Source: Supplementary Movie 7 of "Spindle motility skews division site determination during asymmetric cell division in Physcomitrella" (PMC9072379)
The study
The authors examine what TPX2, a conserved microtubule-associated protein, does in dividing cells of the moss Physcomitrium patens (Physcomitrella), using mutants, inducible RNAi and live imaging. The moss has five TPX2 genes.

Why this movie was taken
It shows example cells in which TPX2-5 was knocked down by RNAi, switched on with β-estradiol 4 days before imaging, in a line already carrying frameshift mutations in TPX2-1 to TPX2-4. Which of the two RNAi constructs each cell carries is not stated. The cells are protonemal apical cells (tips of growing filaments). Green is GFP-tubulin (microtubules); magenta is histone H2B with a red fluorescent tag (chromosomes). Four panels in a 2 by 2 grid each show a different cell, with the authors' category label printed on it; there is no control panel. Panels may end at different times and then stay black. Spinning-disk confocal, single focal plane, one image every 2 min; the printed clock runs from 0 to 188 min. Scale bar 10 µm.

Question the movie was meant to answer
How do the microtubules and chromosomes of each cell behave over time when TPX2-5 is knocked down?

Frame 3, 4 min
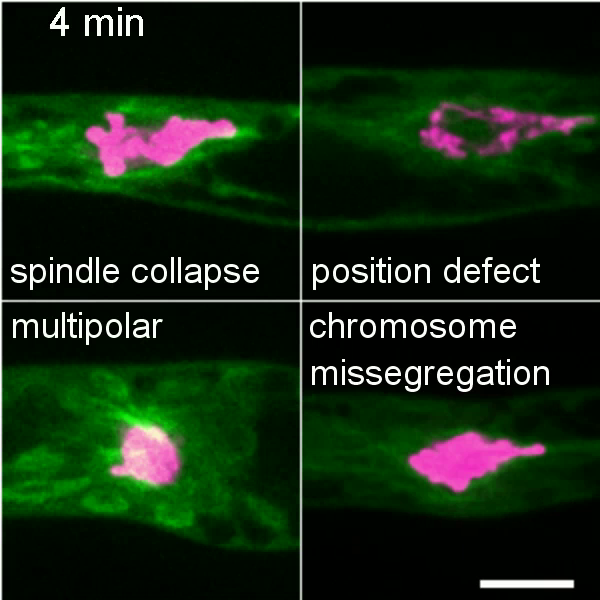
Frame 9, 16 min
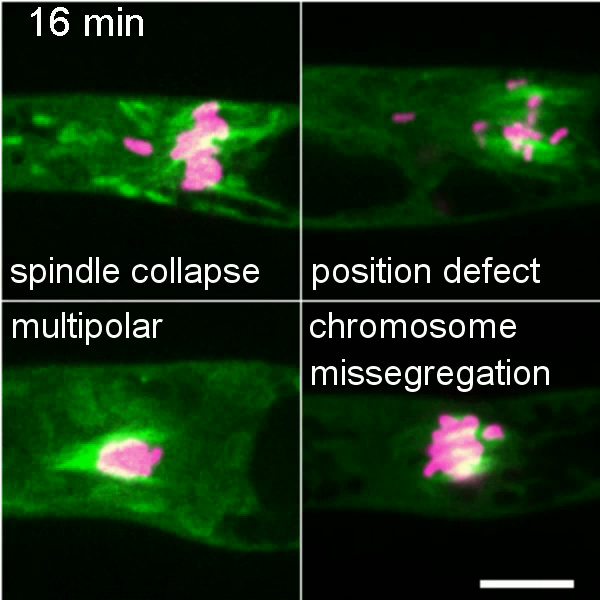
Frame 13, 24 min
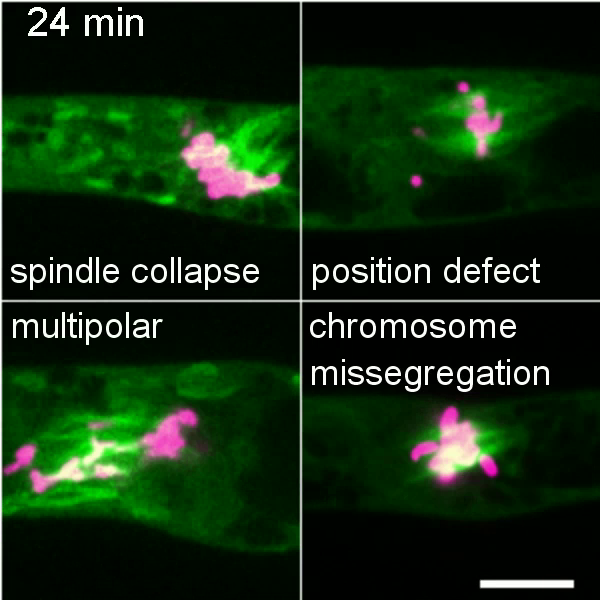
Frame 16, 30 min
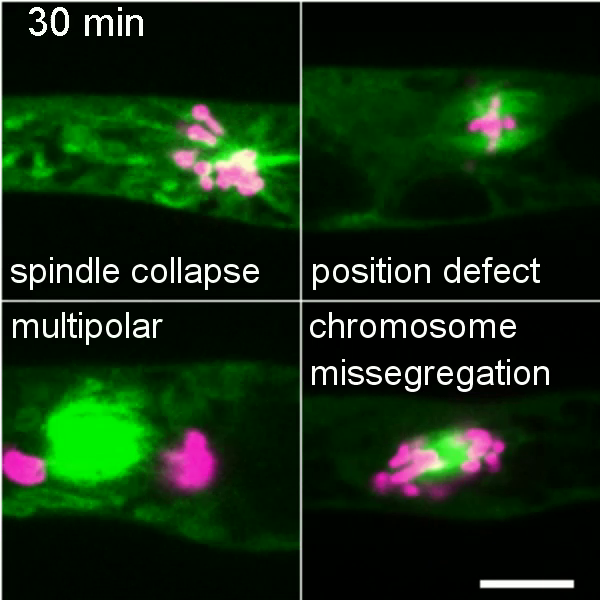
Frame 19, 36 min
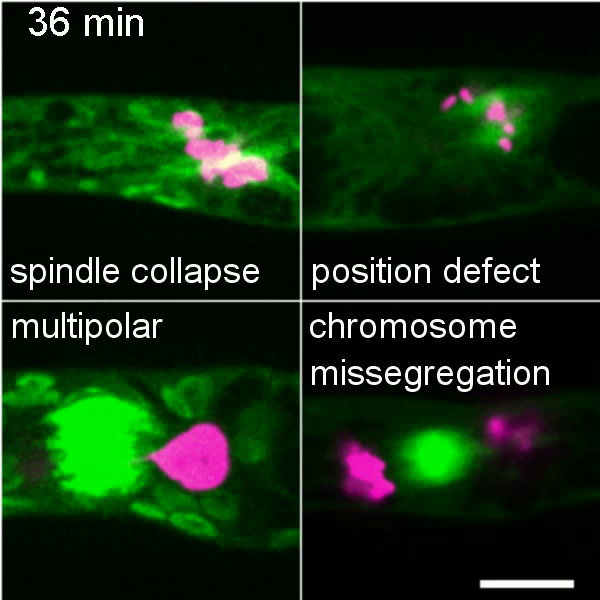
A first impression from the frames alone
The cell that loses its spindle keeps long cytoplasmic microtubule bundles through mitosis. Frames: bundles run through this cell's cytoplasm while its chromosomes are condensed, fanning along the cell at 64 min and threading between chromosomes at 90-106 min. In the other three cells the cytoplasm outside the spindle is mostly diffuse during mitosis. The bundles disappear only when the phragmoplast-like mass grows (144-158 min). Inference: failure to clear or suppress cytoplasmic microtubules could compete with the spindle for tubulin and pull chromosomes apart. Collapse could then be a problem of where microtubules form, not only of too few. The bundles could equally be a result of collapse, since they are clearest after bipolarity is lost; part of the early cytoplasmic signal is probably chloroplasts.

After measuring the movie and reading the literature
Failed moss spindle sends long microtubules through cell
In one moss cell that never builds a proper two-poled spindle, long microtubule bundles run through the cytoplasm for over an hour, and most appear to belong to the failed spindle around the chromosomes rather than being left over from before division.

What cannot be tested comes first. Movie 7 has one collapse cell, no marker of microtubule growth and no bipolar cell arrested equally long. Whether cytoplasmic microtubules cause collapse, and where they nucleate, stays open.

A plant cell entering division normally clears long cytoplasmic microtubules and concentrates polymer in a spindle. The first reader proposed that the collapse cell fails to clear them. A line filter normalised to each cell's cytoplasm finds averages of 10.6-17.4 line pixels per 1000 in this cell at frames 17-56, against 0.4-3.0 in the three other RNAi cells with a spindle. It also detects normal clearance in four of four Movie 1 cells: 8.9-31.0 before the spindle, 0-6.1 with it. The excess is in the mean: only 17 of 40 frames exceed the position cell's single-frame maximum of 14.3.

'Keeps' is wrong. Density falls from 18.1 (frames 3-6) to 6.2 (frames 11-16) and then rises. Early frames show mainly chloroplast-like bodies and a short fan; an aster is clear by frame 12-14, long basal bundles by frame 17-18, and bundles run among scattered chromosomes at frames 40-56. They fade before the phragmoplast-like mass appears at 132-134 min.

From frame 17 on, lines point at the chromosome mass: median miss 2.0 µm against 3.5 µm with shuffled angles, closer in 36 of 40 frames. Before that they do not clearly converge, so a minority of leftover microtubules is possible. I infer that most bundles belong to the failed spindle; capture of microtubules made elsewhere is not excluded.

Movie 6, a collapse in an HM1 gametophore initial, shows late bundles by eye, but the line count there rises clearly only at 160 min and from 200 min, near phragmoplast formation. I count it as weak support.

The paper reports 3 of 52 RNAi cells without bipolar spindles and reduced early microtubules. Fig. 7d shows bundles in the collapse still, undescribed in the passages read; Fig. 7f subtracts cytoplasm. Interference by uncleared microtubules is known in human cells (PMC5778756), and failed acentrosomal bipolarity with excess polymer in worm oocytes (PMC11312516). What is left as new is a timed description in one moss cell. EB1 tracking in several collapse cells, against bipolar cells arrested equally long, would decide the origin.

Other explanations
1. First reader's idea: cytoplasmic microtubules are not cleared and cause collapse by competing for tubulin, about 12%. For: 12.7 per 1000 at frames 7-10 against 3.0 or less in the other cells, and those lines do not clearly point at the chromosomes. Against: much of that signal is chloroplast-like bodies and the tip fan, it falls to 6.2 before long bundles appear, and the perichromosomal array is already weak. A causal test needs more collapse cells.
2. New cytoplasmic nucleation during arrest, later captured by chromosomes, about 15%. For: timing after 30 min; capture would also give convergence. Against: the position cell stays in mitosis for about 60 min with few bundles (mean 3.0, single-frame maximum 14.3).
3. Display scaling, chloroplasts or focus account for the whole effect, about 8%. For: no chloroplast channel, no common display settings, large frame scatter, overlapping ranges. Against: self-normalised contrast; straight bundles emanating from chromosomes; the chloroplast-rich multipolar cell scores only 2.4; chloroplasts should not converge on the chromosomes.

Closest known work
Nearest: PMC5778756 (passages opened), human cells: failure to destabilise interphase microtubules leaves clumps that interfere with spindle assembly. That is the first reader's mechanism, already shown. Differs: there microtubules persist from prophase; here most of the long bundles appear after a dip.
PMC11312516 (passages opened), worm oocytes without centrosomes: PLK-1 loss gives failed bipolarity and ectopic asters. Same pairing; different gene, asters separate from the spindle.
PMC9072379 (source, opened): same cells; bundles visible in a still, not described.
PMC12012799 (passages opened), Arabidopsis TPXL3 knockdown: spindles without recognisable poles; long cytoplasmic bundles not in the passages read.
PMC5371999 (passages opened), review: moss augmin RNAi halves spindle microtubules; moss kinesin-5 RNAi does not give monopolar spindles.
PMC6433463 and PMC12708537 (passages opened): moss missegregation and cytokinesis failure; no such bundles in the passages returned.
PMC3808333 (abstract only): TPX2 overexpression makes ectopic nuclear and perinuclear bundles.
Left as new: a description, in one moss cell, of when long bundles appear after spindle failure and that they point at the chromosomes.

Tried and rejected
A first, looser line filter could not tell bundles from chloroplasts and cortex and was discarded. Absolute green levels between panels were not compared because display settings are unknown; the near/far excess is only supportive. The mirror-image direction test (129 of 161 closer in frames 17-56) was replaced by an angle-shuffling test because mirroring depends on cell tilt. The Movie 6 line count does not clearly confirm the late bundles. Chloroplast signal could not be removed without a separate channel.

